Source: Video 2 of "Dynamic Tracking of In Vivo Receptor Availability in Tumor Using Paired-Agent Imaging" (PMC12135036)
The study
The authors inject anaesthetised nude mice bearing human FaDu head and neck tumours (EGFR-positive, base of tongue) with two near-infrared agents together, image the skin-exposed tumour, then inject an unlabelled EGFR-binding agent or vehicle. They test whether EGFR availability can be followed in one animal.

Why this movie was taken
It is the vehicle control example (0.9 nmol ABY-029, 2.5 nmol IRDye 700DX; PBS at 300 min). Left: ABY-029, EGFR-targeted, 800 nm channel. Middle: IRDye 700DX, untargeted, 700 nm. Right: BPdeconv, unitless binding potential calculated from both signals with a muscle-based correction, used as a measure of available EGFR. Top: maps with colour bars; white dashed outline, tumour region. Bottom: complete time curves; dashed line, 300 min; the solid grey line appears to mark current time. Images were taken every 2 min at first, then every 6 min to 300 min, then every 2 min to 360 min, so frames are probably unevenly spaced. Resolution 84 µm; no scale bar.

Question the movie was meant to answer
How do the two agents' signals and the binding potential in the tumour behave over time, and does a vehicle injection affect them?

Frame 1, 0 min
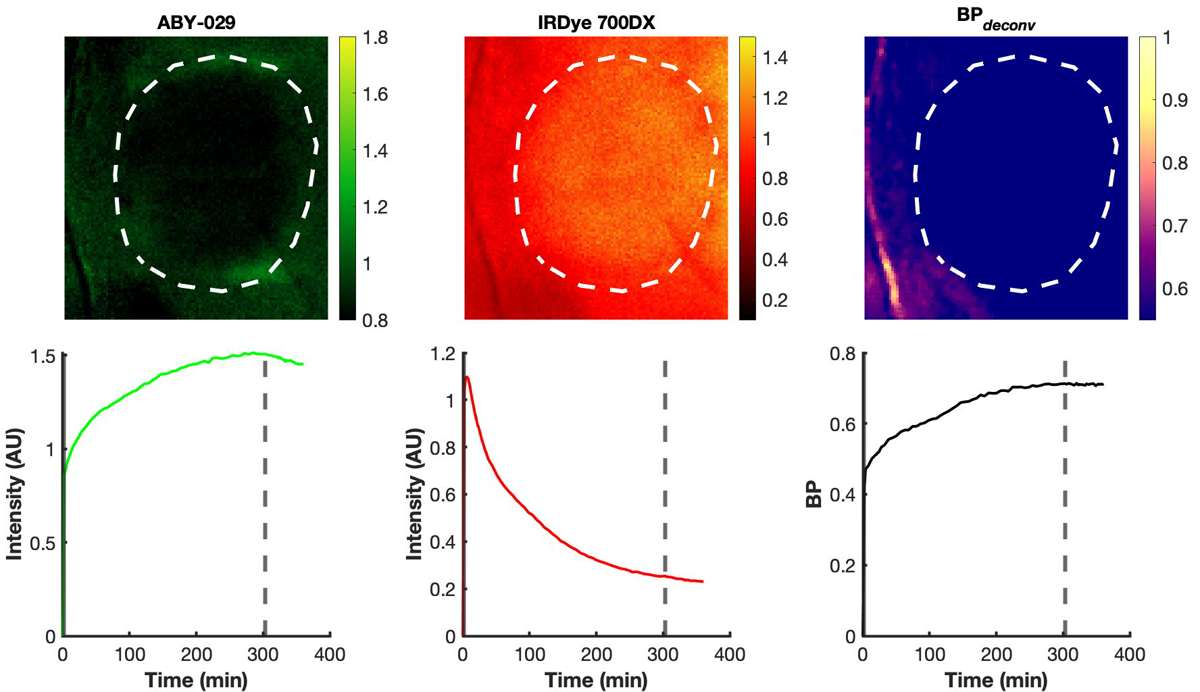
A FaDu tumour in a living mouse is receiving two tracers from the same blood supply. ABY-029, a small affibody-based agent, leaves the vessels, crosses the interstitium and can bind EGFR on the carcinoma cells. IRDye 700DX enters with it but has no target, so it reports perfusion, leakage and washout. Their comparison estimates binding potential, which depends on free receptor density and affinity. Unbound agent should wash back into blood as plasma levels fall, while receptor-bound ABY-029 is held. PBS at 300 min blocks no receptors, so any change around it should reflect ongoing kinetics or handling.

The tumour is now in its delivery phase, just after injection. IRDye 700DX has already reached it, reading about 1.05 in the interior against 0.83 in nearby tissue, while ABY-029 shows the opposite, about 0.83 against 0.89. The units are arbitrary and probably relative to a reference image, so the dark core need not be poorly supplied. Untargeted agent may simply load the tumour fastest, while ABY-029 still has further to climb there. The core is not empty, since that scale starts at 0.8.

Binding potential is below its 0.55 display floor throughout the tumour, yet its mean has already jumped to roughly 0.4–0.45. That is hard to read as receptor filling, because in two companion animals it was near zero by about 10 min, so part of it may be a calculation offset. The high streak outside the tumour follows a fold-like line that is dim in both tracers, so it is probably an artefact too.

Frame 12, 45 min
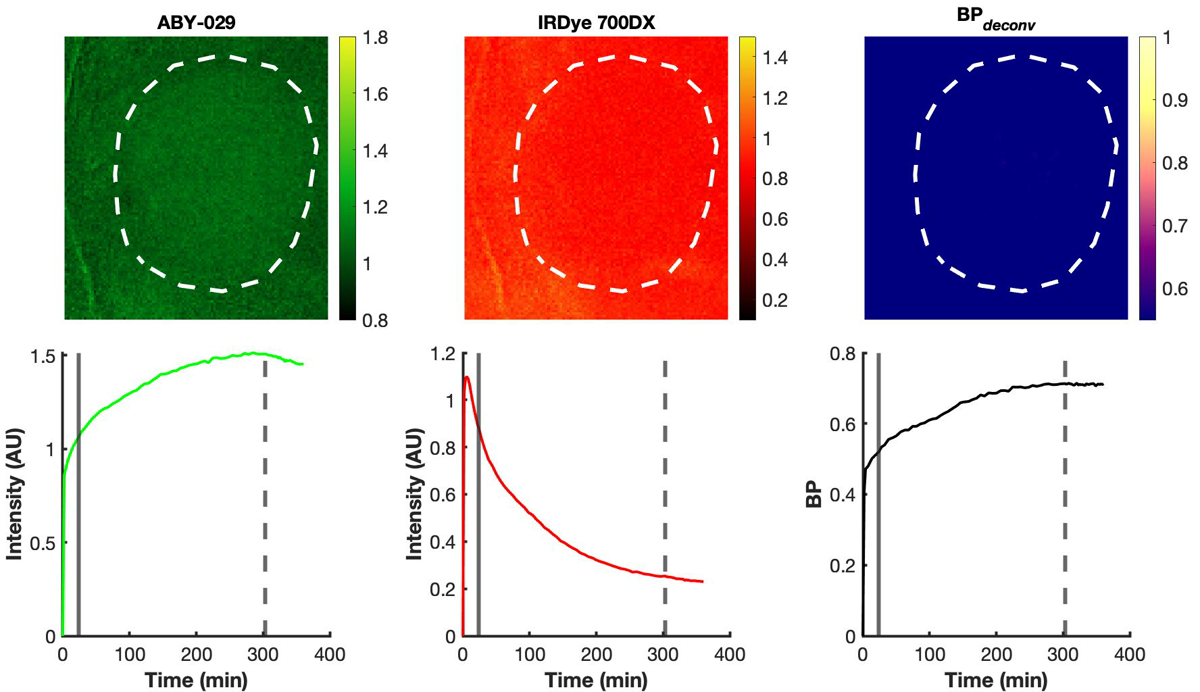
The tumour is moving from delivery into retention: its two tracers arrived together but now part ways. By the plots' own clock, about 24 min, IRDye 700DX has peaked near 1.1 and dropped to roughly 0.9, as untargeted agent drains back toward falling plasma levels. ABY-029 has instead climbed from about 0.87 to 1.07, probably because EGFR on the carcinoma cells captures it as it diffuses in. Different plasma clearance of the agents could contribute. The tumour now shows slightly more relative ABY-029 gain and IRDye 700DX loss than nearby tissue.

Both tracer maps became uniform at 1 about 14 min in, so pixels appear normalised to that time. The earlier dark core therefore meant ABY-029 still to accumulate relative to that reference. Equal normalised signals would make a simple ratio-based binding potential zero at that moment, yet the mean reads about 0.5 there and 0.52 now, still under the map's floor. Its slow rise is thus a safer sign of retention than its absolute value. The binding-potential streak outside the tumour has faded as the tracer maps evened out, which strengthens the artefact reading.

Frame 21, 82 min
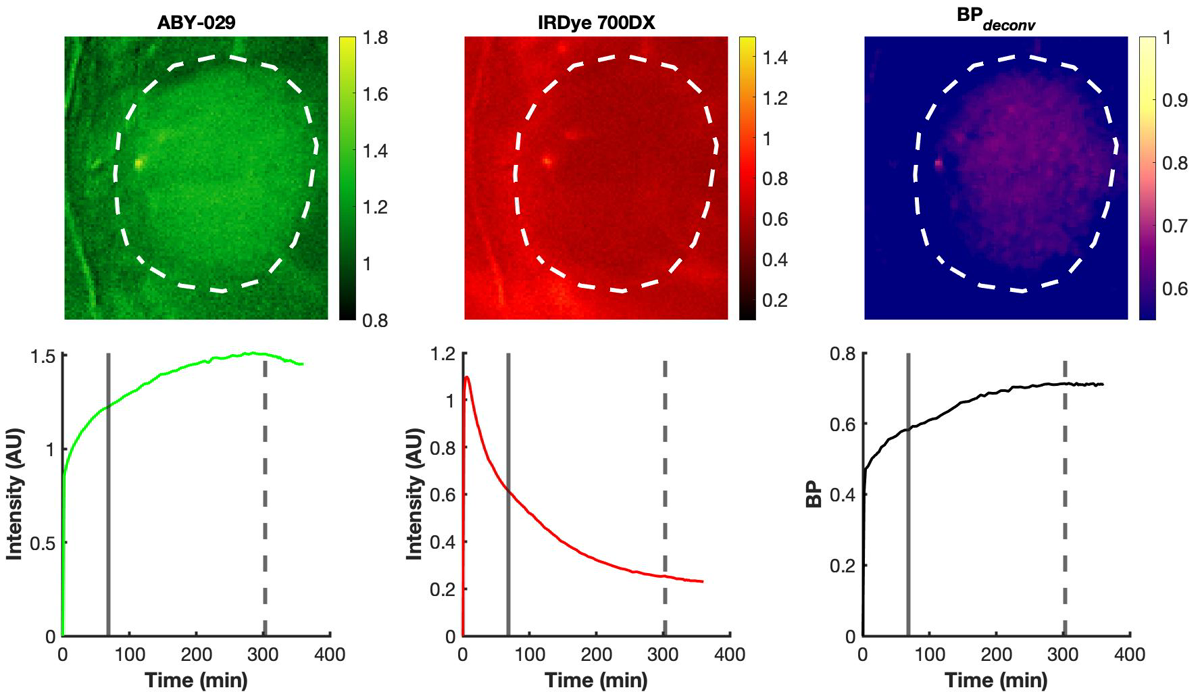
The tumour is now separating from its surroundings by retention: its EGFR-positive cells probably hold ABY-029 while unbound tracer drains away. From about 24 to 68 min on the plots' clock, mean ABY-029 rises from 1.07 to 1.22 and IRDye 700DX falls from about 0.9 to 0.6, both more slowly by the end. IRDye 700DX falls further in the tumour than around it, suggesting quicker exchange with blood there, so washout as well as capture widens the gap.

Binding potential reaches about 0.58 and first clears the display floor in the tumour interior, spreading into a mottled mass that stops short of much of the outline. The edge may hold fewer carcinoma cells or more normal tissue, and the fine mottling could be noise.

One spot near the tumour margin gains ABY-029 and keeps IRDye 700DX near 1 while the tumour around it drains to 0.6, and a second, fainter spot beside it is just beginning to stand out at about 0.7. EGFR binding alone cannot explain retained untargeted tracer; local leakage, pooling or poor drainage is likelier. The two tracers sit side by side at the brighter spot rather than exactly together, so the high and low binding potential next to each other there probably reflects imperfect overlap of the channels.

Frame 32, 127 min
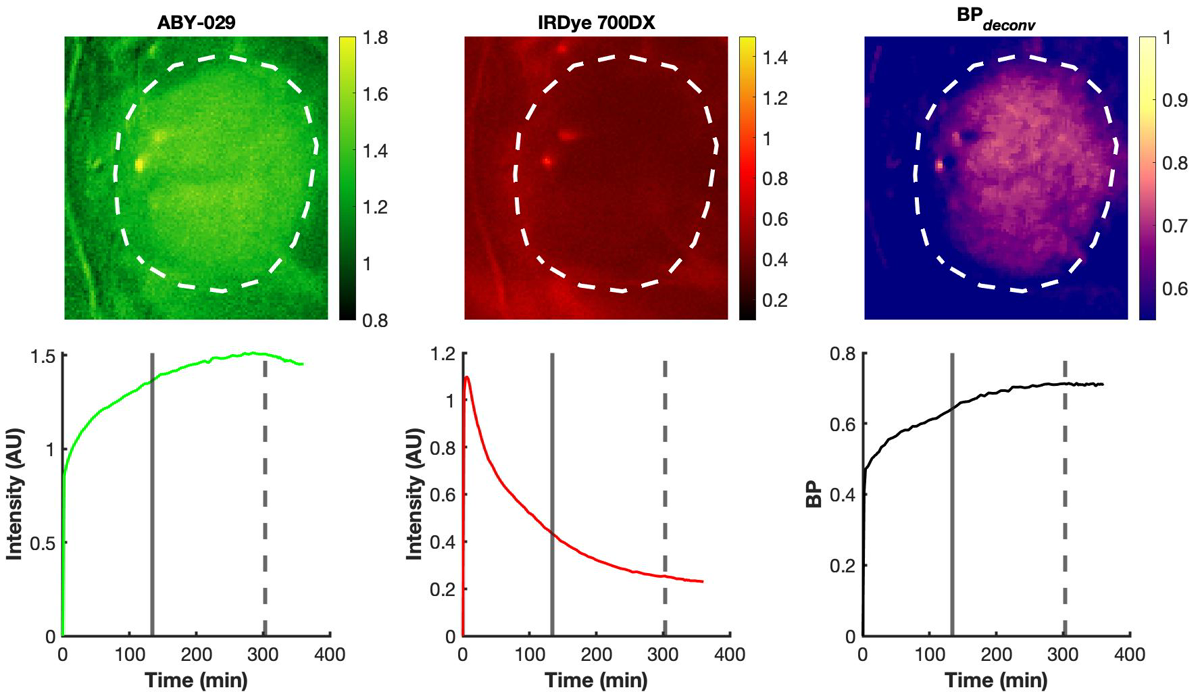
The tumour is now in sustained retention: ABY-029 still accumulates while untargeted tracer drains. From about 68 to 134 min on the plots' clock, mean ABY-029 rises from 1.22 to 1.37 and IRDye 700DX falls from 0.61 to 0.43. Binding potential climbs from 0.58 to about 0.64 and now clears the floor across most of the mass, with patches above 0.7, while surrounding tissue stays mostly below it. This rise need not mean more EGFR. More likely the carcinoma cells are still filling receptors by slow diffusion and binding. Internalisation of bound agent could add a little, although a related EGFR affibody enters cells only slowly (PMC6162391). Patchiness may reflect uneven receptor access.

The second marginal spot now stands out clearly, keeping IRDye 700DX near 0.65–0.7 as tumour around it falls to about 0.4. The first has begun to drain, from about 1 to 0.85, so its tracer is slow to leave rather than sealed in. At both spots ABY-029 is offset in the same direction, and skin folds outside the tumour show the same offset. The two channels are therefore slightly misaligned across the field, and the adjacent high–low pairs in binding potential are a product of that, not a local difference in EGFR.

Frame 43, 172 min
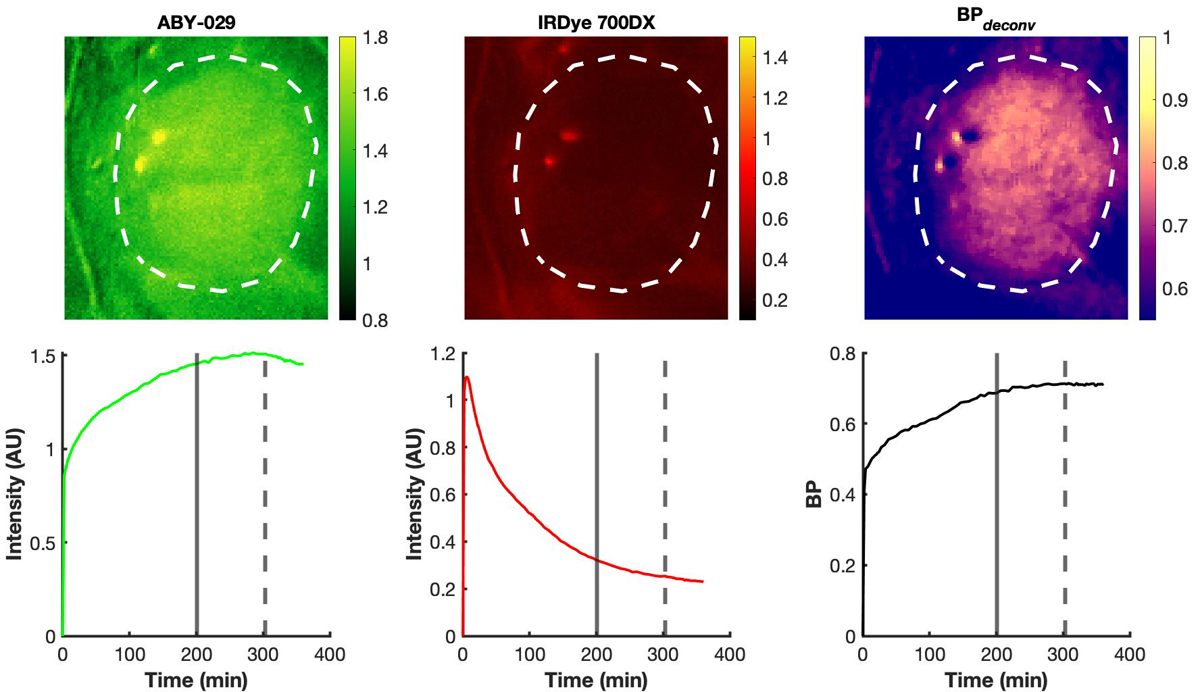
The tumour is nearing a balance between ABY-029 capture and release as its supply of free tracer runs down. Over about 134 to 200 min on the plots' clock, mean ABY-029 rises from 1.37 to only about 1.45, a slower gain than over the previous, similar interval. IRDye 700DX drops from 0.43 to 0.32. Its fractional loss keeps slowing, from about 0.8% per minute in the first hour to 0.55% and now 0.45%, so it does not drain from one well-mixed pool. Probably a fast-exchanging part left first and slower tissue pools, or tracer still in plasma, make up more of what remains. Binding potential climbs from 0.64 to 0.69, slowing in the later half, so net receptor capture is probably approaching a plateau.

The tumour interior now reads about 0.75–0.8 and grades down toward the margin, consistent with fewer carcinoma cells or more normal tissue there. Weak patches outside could be EGFR in normal tissue or imperfect correction.

Both marginal spots still hold more IRDye 700DX than the tumour around them while ABY-029 brightens beside them, especially at the second. Their high–low pairs sharpen, as steady channel misalignment would predict when both tracers stand out more from their surroundings, so the pits do not mark receptor-poor cells.

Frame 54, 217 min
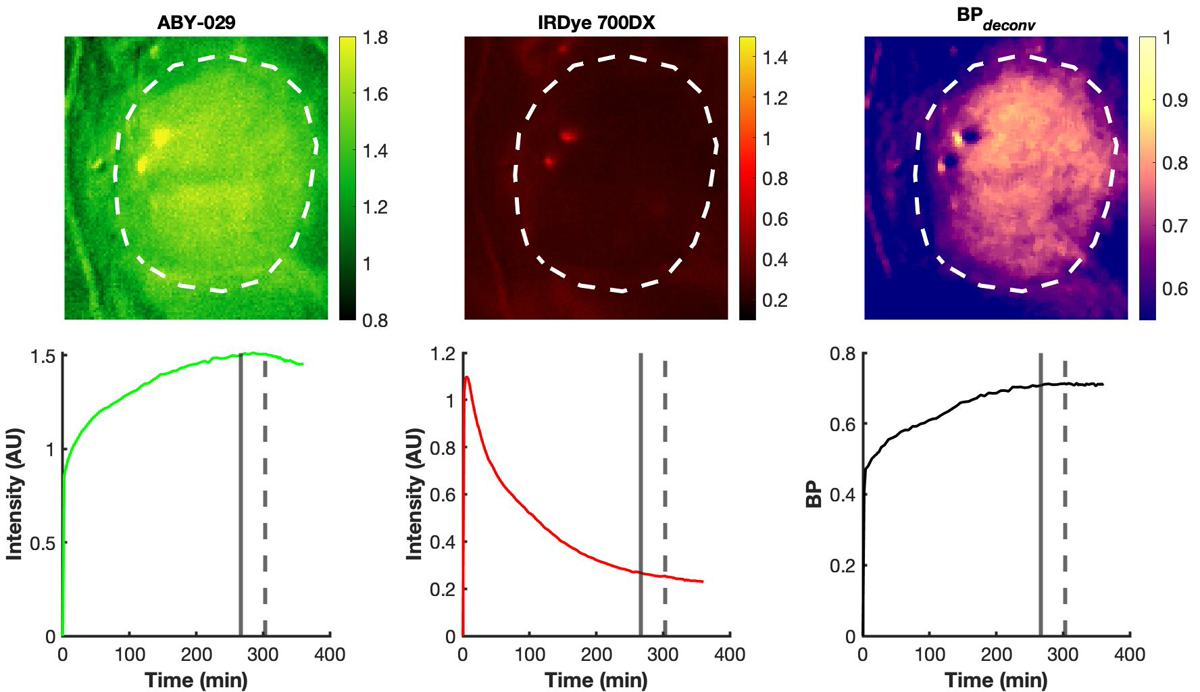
The tumour has almost reached its binding plateau: EGFR capture of ABY-029 is now nearly matched by release and loss as free tracer runs low. From about 200 to 266 min on the plots' clock, mean ABY-029 gains only about 0.05, to 1.50, and binding potential edges from 0.69 to 0.71. This levelling comes before the PBS injection, so the vehicle cannot have caused it. It more likely reflects falling supply than receptor saturation, though these curves alone cannot separate the two.

IRDye 700DX falls from 0.32 to 0.27, and its fractional loss slows again, to under 0.3% per minute. A slowly exchanging pool or constant background probably makes up a growing share of what remains.

The interior now reads about 0.8, still grading down toward the margin. A lower patch inside one edge, about 0.67 against 0.73 around it, has been deepening since at least 134 min. It keeps about 14% more IRDye 700DX than its surroundings, while ABY-029 is nearly equal, so slower local clearance of untargeted tracer accounts for most of the difference. Fewer accessible receptors could still contribute, since the same ABY-029 total would then include more unbound agent. The two marginal spots persist.

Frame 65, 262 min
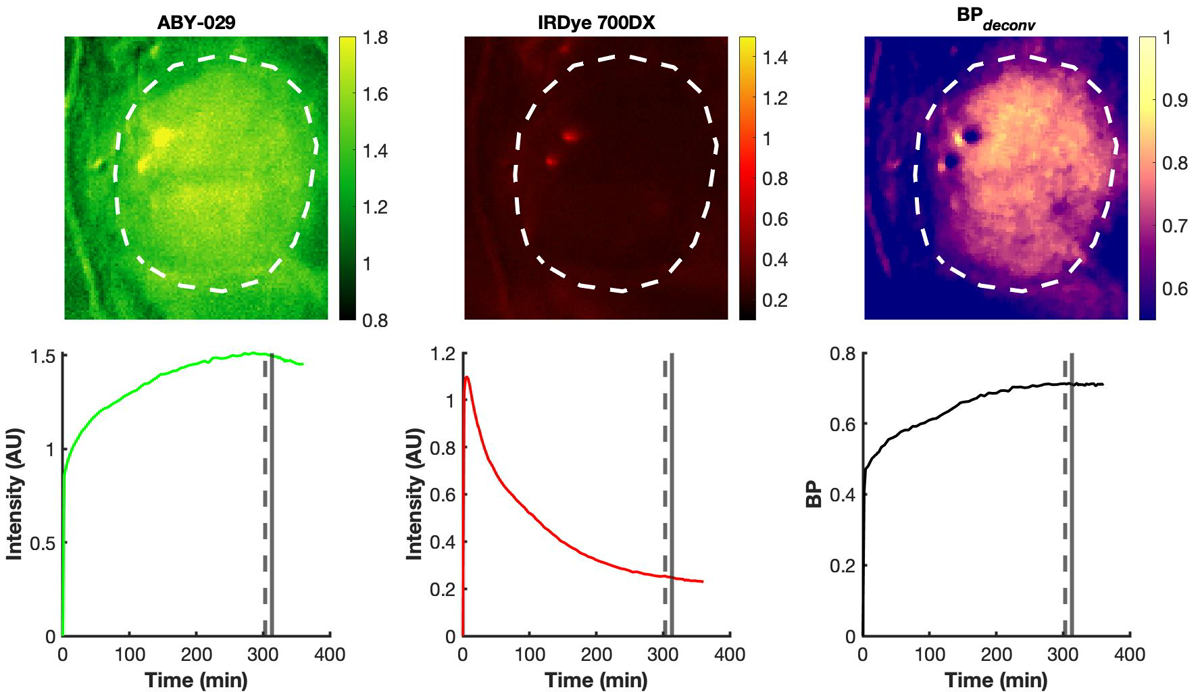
The tumour has reached its binding plateau, and PBS does not visibly disturb it. From about 266 to 313 min on the plots' clock, mean binding potential stays near 0.71, and the interior pattern is essentially unchanged about 10 min after the dashed line. With no competitor, EGFR on the carcinoma cells keeps the same apparent availability. IRDye 700DX eases only from about 0.27 to 0.25 without a step, so the injected fluid causes no obvious change in perfusion or washout.

Mean ABY-029 levels off at about 1.51 near 285 min and is roughly 1.50 by 313 min. The dip from that crest to the dashed line is under 0.01, little more than the frame-to-frame scatter, and nearby tissue holds steady until about the line. The timing therefore hints that accumulation had already stopped before PBS, but does not show that loss had begun. Release, with clearance of unbound agent, probably now balances capture from dwindling plasma supply. Binding potential can stay flat because both signals change little.

The marginal pits and their high partners persist, as fixed channel misalignment would produce.

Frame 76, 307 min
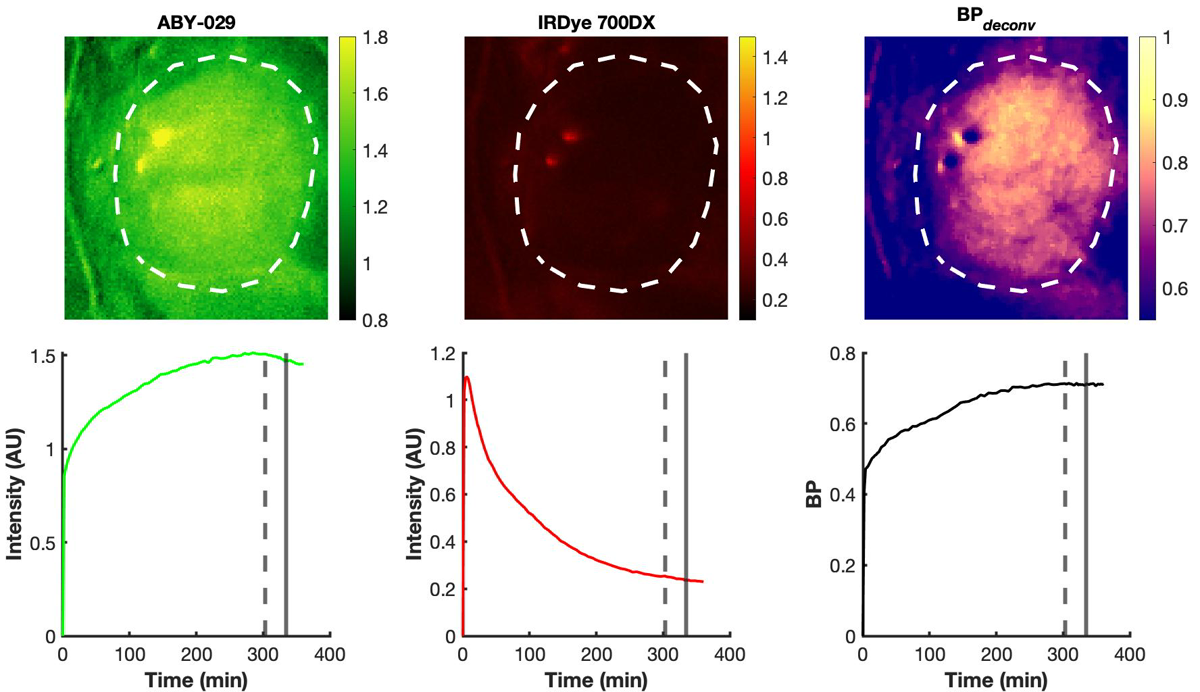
The tumour is now slowly losing ABY-029 while its apparent EGFR availability holds steady. From about 313 to 334 min on the plots' clock, mean ABY-029 slips from roughly 1.50 to 1.47 and IRDye 700DX eases from about 0.25 to 0.24, but binding potential stays near 0.71. With only PBS on board, ABY-029 that leaves a receptor can still rebind.

The companion animals given an unlabelled EGFR binder behave very differently: within about 30 min mean binding potential falls by roughly 30–40%, although tumour ABY-029 rises by 12–23%, in nearby tissue as well. The competitor probably releases ABY-029 from EGFR elsewhere, perhaps the liver, which can act as a depot for EGFR affibodies (PMC6162391), while blocking capture in the tumour. This tumour shows neither the ABY-029 rise nor the binding-potential fall, so neither follows from injecting fluid alone.

The ABY-029 decline, about 0.001 per minute since around the time of the injection, is clearer than just after its crest. Nearby tissue loses it just as fast, so a general cause, such as falling free tracer, photobleaching under the more frequent imaging or a small fluid effect, fits better than selective receptor loss.

The interior pattern persists, including the lower patch near one edge and the pairs at the marginal spots.

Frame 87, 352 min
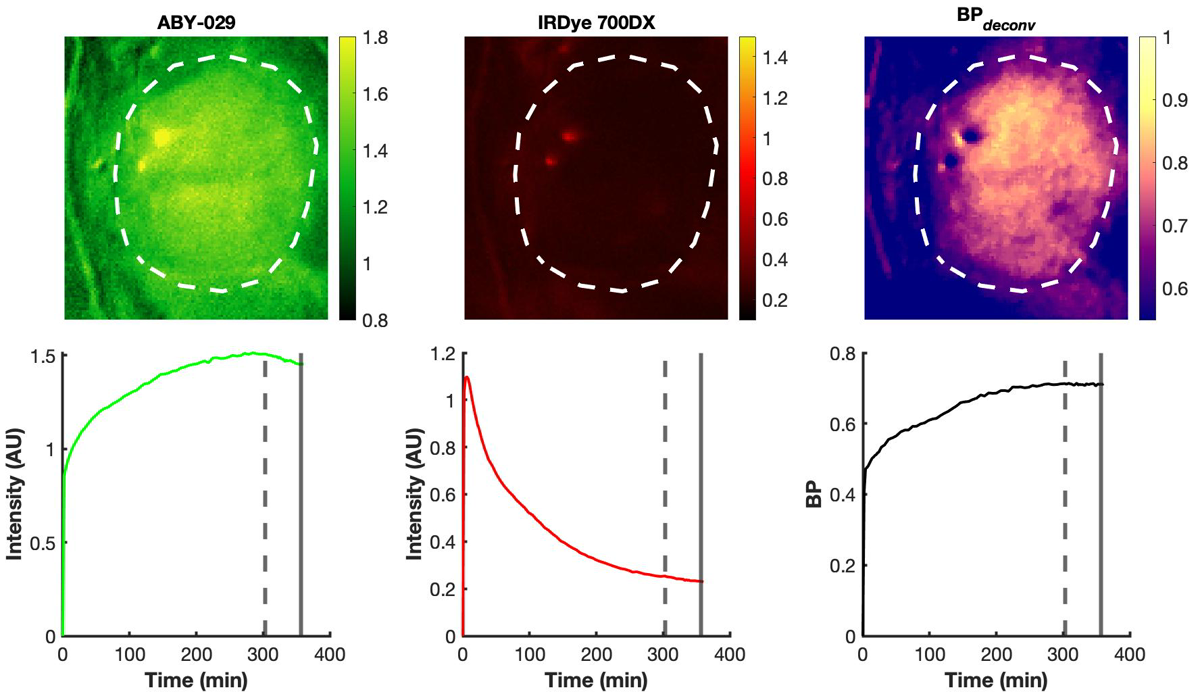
The tumour ends the recording at its binding plateau: its carcinoma cells lose a little more ABY-029, yet apparent EGFR availability does not fall. From about 334 to 357 min on the plots' clock, mean ABY-029 slips from 1.47 to 1.45, levelling slightly at the very end, and IRDye 700DX creeps down to about 0.23. Binding potential stays near 0.71, and the interior keeps its pattern. Nearly an hour after PBS, neither tracer nor binding potential shows a step attributable to vehicle.

ABY-029 is down only about 4% from its crest, so most of it is still held, probably by receptor binding and rebinding, perhaps also inside cells. Its loss has run at a near-constant rate, about 0.001 per minute, since roughly the dashed line. Nearby tissue falls by the same amount, about 0.05, and so by a slightly larger fraction. Slow release from tumour receptors cannot explain that shared loss by itself. Declining plasma tracer, bleaching under the denser imaging and handling remain possible, and the movie cannot separate them because PBS and the faster schedule began together.

The marginal spots still keep more IRDye 700DX than the tissue around them, and their pits and high partners remain in place.

